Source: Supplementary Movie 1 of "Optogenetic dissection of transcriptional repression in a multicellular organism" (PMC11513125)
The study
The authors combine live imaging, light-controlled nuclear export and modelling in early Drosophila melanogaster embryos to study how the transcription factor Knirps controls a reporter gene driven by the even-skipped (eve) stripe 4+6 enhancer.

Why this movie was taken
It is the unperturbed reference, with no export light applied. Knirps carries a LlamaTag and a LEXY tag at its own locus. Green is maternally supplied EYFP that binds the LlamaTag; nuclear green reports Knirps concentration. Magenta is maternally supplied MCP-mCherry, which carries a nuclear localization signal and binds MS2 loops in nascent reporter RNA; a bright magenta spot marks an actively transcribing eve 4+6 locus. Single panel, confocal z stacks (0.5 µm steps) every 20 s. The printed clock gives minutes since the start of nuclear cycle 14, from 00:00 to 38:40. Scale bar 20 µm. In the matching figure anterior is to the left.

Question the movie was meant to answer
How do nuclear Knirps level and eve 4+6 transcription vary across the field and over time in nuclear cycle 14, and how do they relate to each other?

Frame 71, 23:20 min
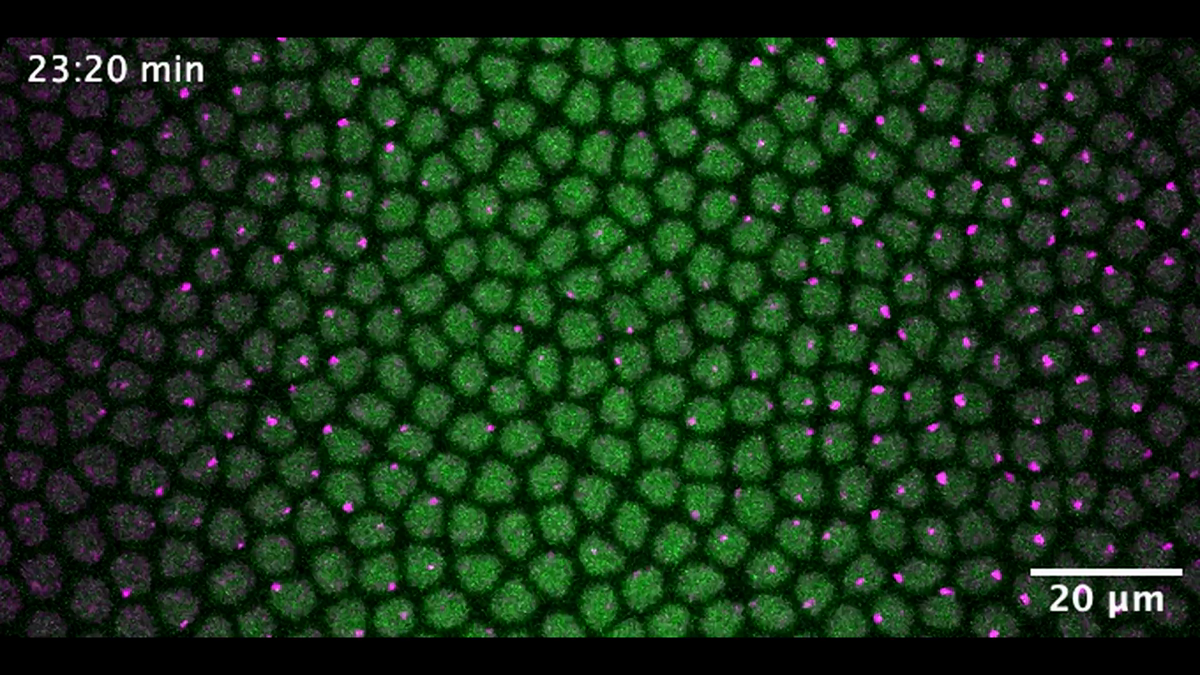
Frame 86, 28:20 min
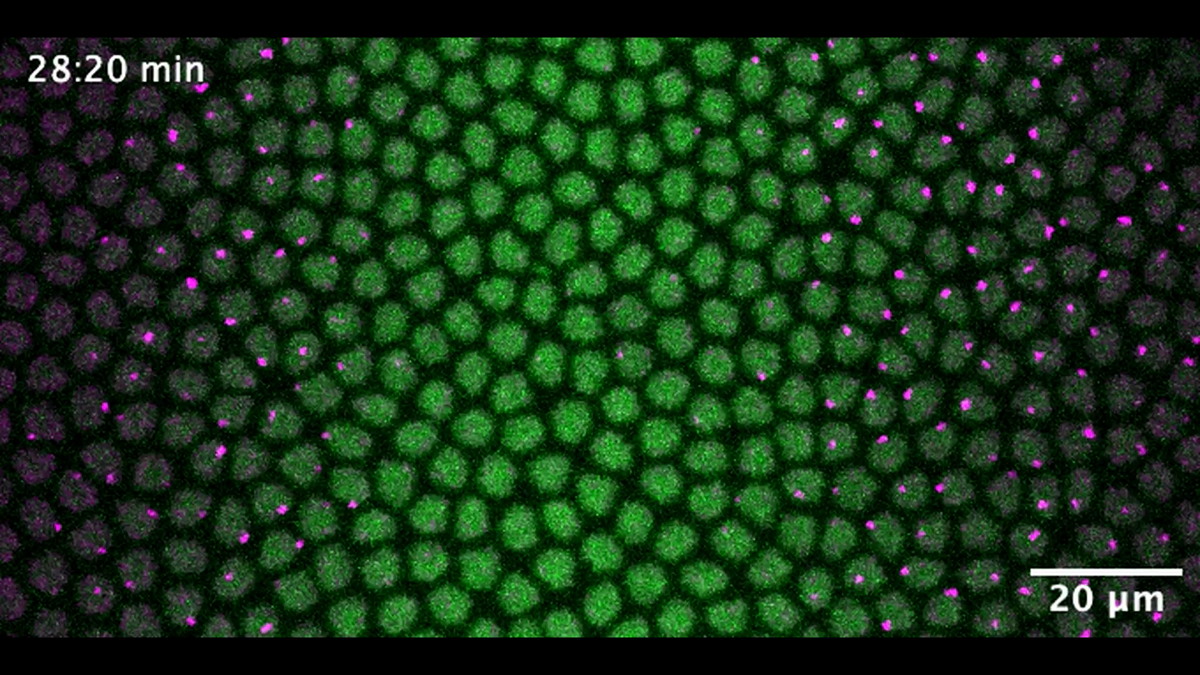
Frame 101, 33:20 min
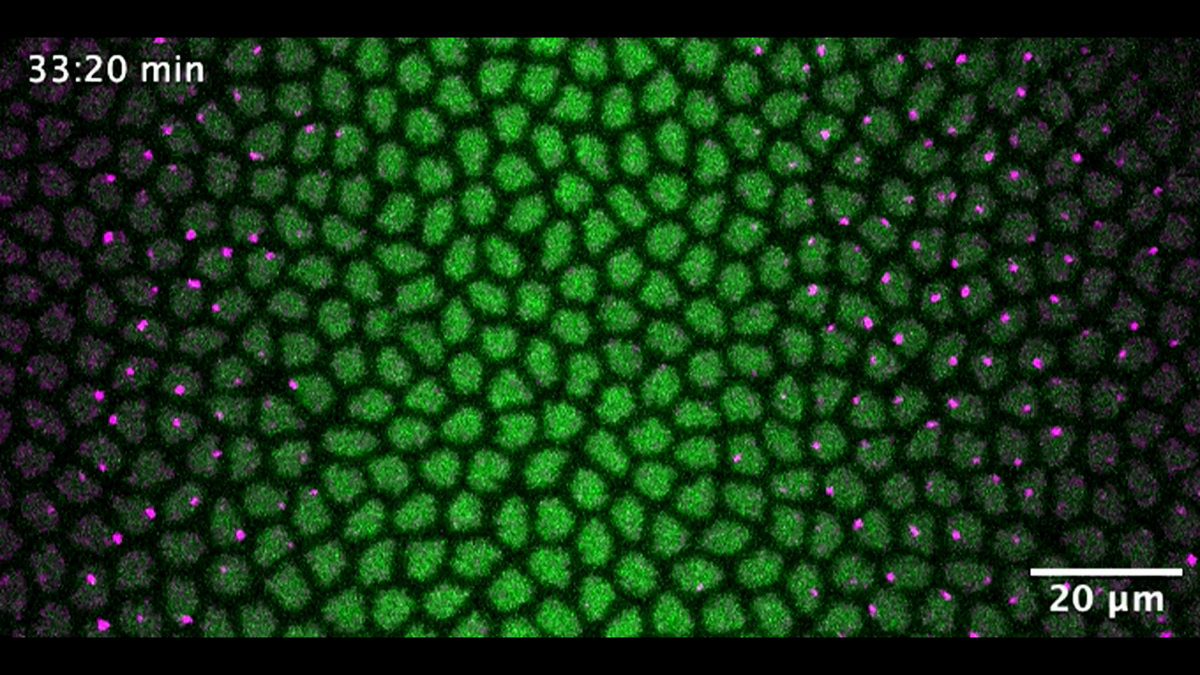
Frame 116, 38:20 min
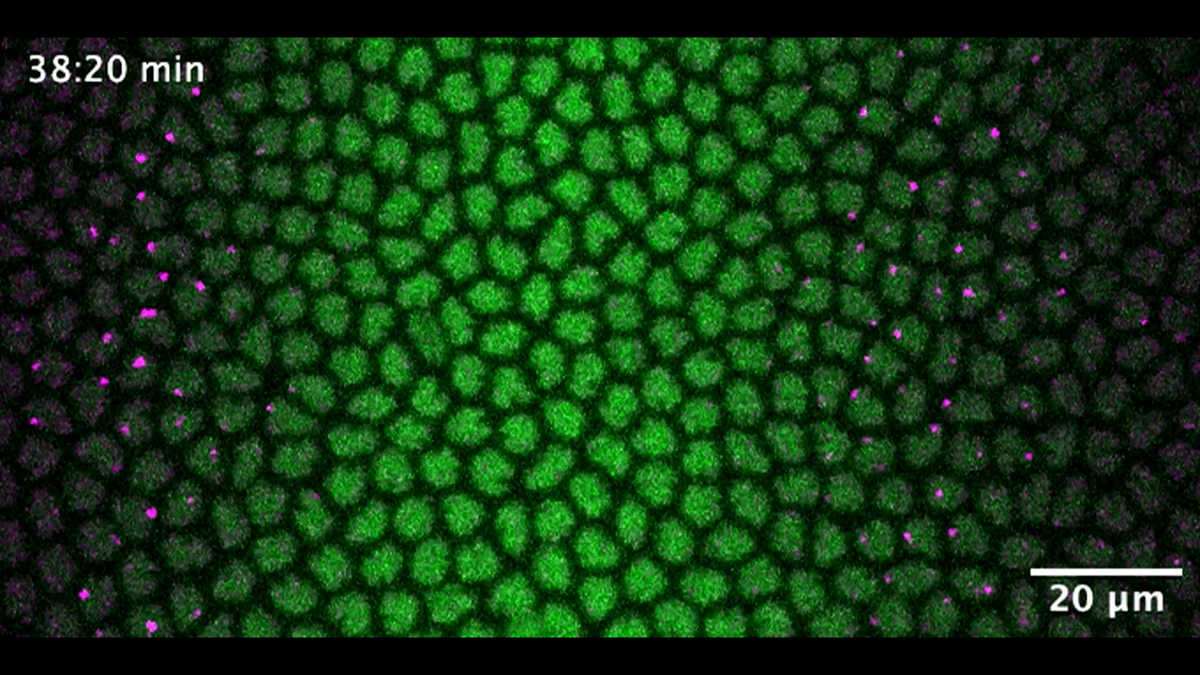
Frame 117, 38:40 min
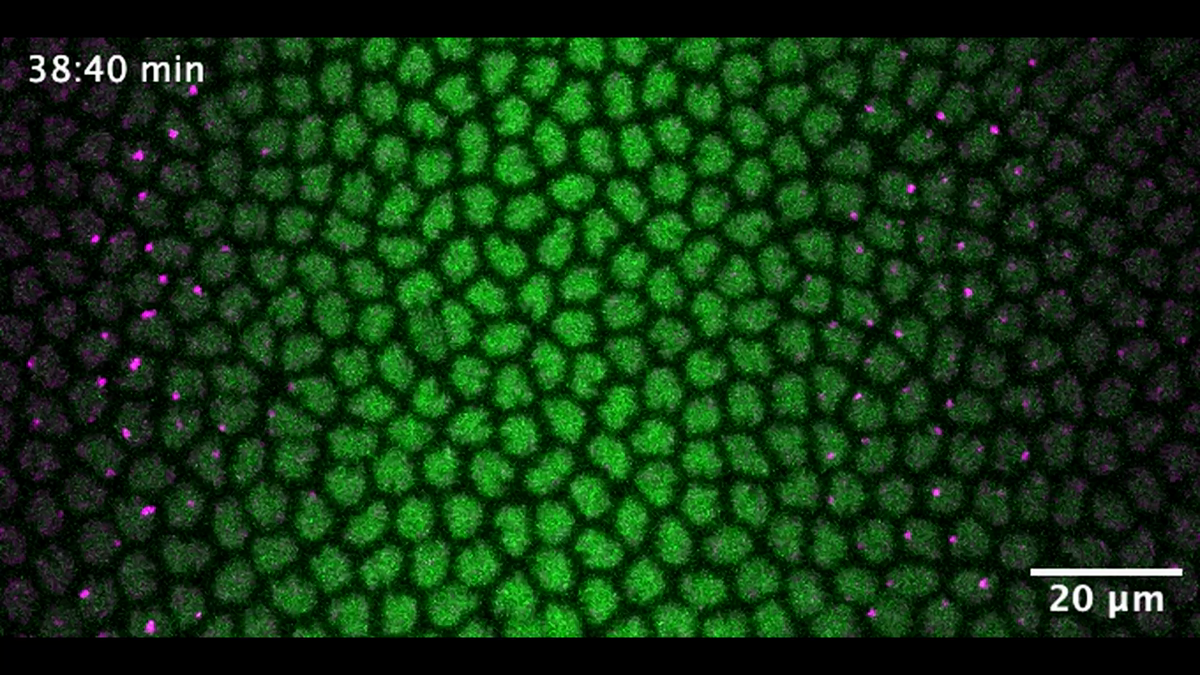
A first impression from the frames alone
Stripe 4 moves forward by about three nuclear rows through switching in nearly stationary nuclei. Frames show active loci just anterior to the Knirps band at 23:20. By 38:20 a tight strip lies farther forward, about 20 µm by the earlier notes, while nuclei barely move. Inner loci go dark as nuclear EYFP builds around them, and forward loci stay lit or start. Anterior gap-domain shifts are established knowledge. That the stripe's front edge tracks a retreating anterior repressor, and is therefore not driven by Knirps, is inference. Knirps can explain loss at the rear, but not gain at the front in nuclei that were already Knirps-poor.

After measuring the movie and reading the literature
Stripe 4 moves forward across nearly still nuclei
In one fly embryo, the fourth even-skipped stripe moves toward the head because nuclei at its front switch the reporter on (18 of 32 quiet ones) while nuclei at its rear switch it off, and the nuclei themselves move only about 1 µm, a behaviour already described for this gene.

Stripe 4 of even-skipped moves toward the head in this movie by switching, not by carrying its nuclei along. Of 32 front nuclei that were quiet from 16:20 to 23:00, 18 became steadily active late and 11 stayed quiet. Nine of the 18 had hardly been lit before and five never; the others restarted. Of 66 active nuclei, mostly toward the rear, 41 went dark. The anterior nuclei themselves shifted about 1 µm the other way.

In nuclear coordinates the centre of activity moves about 16 µm, or 2.4 nuclear spacings. The rear advances about 26 µm and the front about 8 µm, so the stripe narrows. The front estimate is loose (CI -21 to -1 µm, touching zero at a noisy threshold) and lies near the image border. The gain survives stricter thresholds: 20 of 37 and 19 of 40. The same test gives 0 of 62 in the Knirps core, and stripe 6 shows no step that a focus or gain change would cause.

The cause is where the first reader went further than the movie. Hunchback, the proposed anterior repressor, is never imaged, so its retreat is untested; a rising activator would look the same. What can be said is that Knirps rises in 18 of 18 nuclei that switch on, with no correlation in size, so front gain is not relief from Knirps. At the rear Knirps matters, because the paper's flank loci reactivate on export. But a single Knirps level does not explain the rear: its contours move only 9-11 µm while activity retreats 26 µm. The paper's lower half-repression level toward the anterior agrees with this.

Repetition is partial. Movie 4 shows a weaker rise before light (0.16 to 0.43, n=18, p=0.04; p=0.07 at the stricter threshold), and Knirps export then confounds it. Movies 2 and 3 cannot test it.

The source paper maps activity over position and time, plots the Knirps shift and tells reviewers that Hunchback sets the anterior border, without following front nuclei. Berrocal et al. (PMC7864633) already showed, with tracked nuclei, that all seven stripes move by starting in front and stopping behind. PMC10948998 ties the two borders of stripe 4 to Hunchback and Knirps. What remains new is small: Knirps seen rising in the nuclei that switch on, in one embryo.

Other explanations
1. Nuclear flow carries the stripe. Against: anterior nuclei move about 1 µm the other way. <2%.
2. Only rear loss (the stated refutation). Against: 18 of 32 quiet front nuclei gain; 0 of 62 in the core control. For: front-edge CI is wide and reaches 0 at the lowest threshold. <3%.
3. Focus, z-range, gain or threshold reveals anterior loci late. Against: stripe 6 and MCP background show no matching step; result holds at thresholds 60 and 80; nuclei start at different times, about 23-38 min; the posterior image edge loses signal instead. For: in Movie 4 anterior grain gives a small false rise at threshold 45. A local depth effect is not excluded. About 5%.
4. Border bursting noise. Against: 24 up versus 4 down in 33 nuclei, sustained. For: 9 of 18 are restarts. <5%.
5. Front gain from a rising activator or another moving input, with no Hunchback retreat. For: nothing measured excludes it. Against: reported Hunchback control of this border. 30-35%.
6. Low Knirps activates at the front. For: green and activity rise together there. Against: no per-nucleus correlation, and in Movie 4 flank activity stays up after export (0.43 to 0.57 as green falls 50 to 43). About 3%.

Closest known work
PMC7864633 (Berrocal et al. 2020, eLife; opened) is the nearest. Same: live MS2 with tracked nuclei; in all seven eve stripes the anterior edge starts bursting and the posterior edge goes quiet; movement mainly expression flow, attributed to shifting repressors; stripes 4-6 make small anterior shifts. Different: whole-eve BAC and no repressor readout; it names simultaneous protein and transcription imaging as future work.
PMC10948998 (Krüppel dosage and eve, 2024; opened in passages). Same: front of stripe 4 tied to Hunchback, rear to Knirps. Different: compares genotypes, not single nuclei over time.
PMC5633203, PMC2646127 (search openings only, not opened): dynamic pair-rule and gap domain shifts.
PMC11513125, the source (opened): as above.
Left as new: Knirps read in the same front nuclei, seen rising in 18 of 18 risers, in one embryo.

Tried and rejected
First segmentation run gave no output, redone. Spot threshold 10 picked MCP grain; replaced by 45, with 35, 60 and 80 as checks. A focus jump near 23 min was tested and not supported. My first Knirps contour calculation failed on missing values; the corrected one went against my draft view that rear loss simply follows one Knirps level, and that claim is narrowed. The off-level at 26-33 µm (71 units) rests on 2 nuclei and is not used. Nuclei under the clock text were excluded.

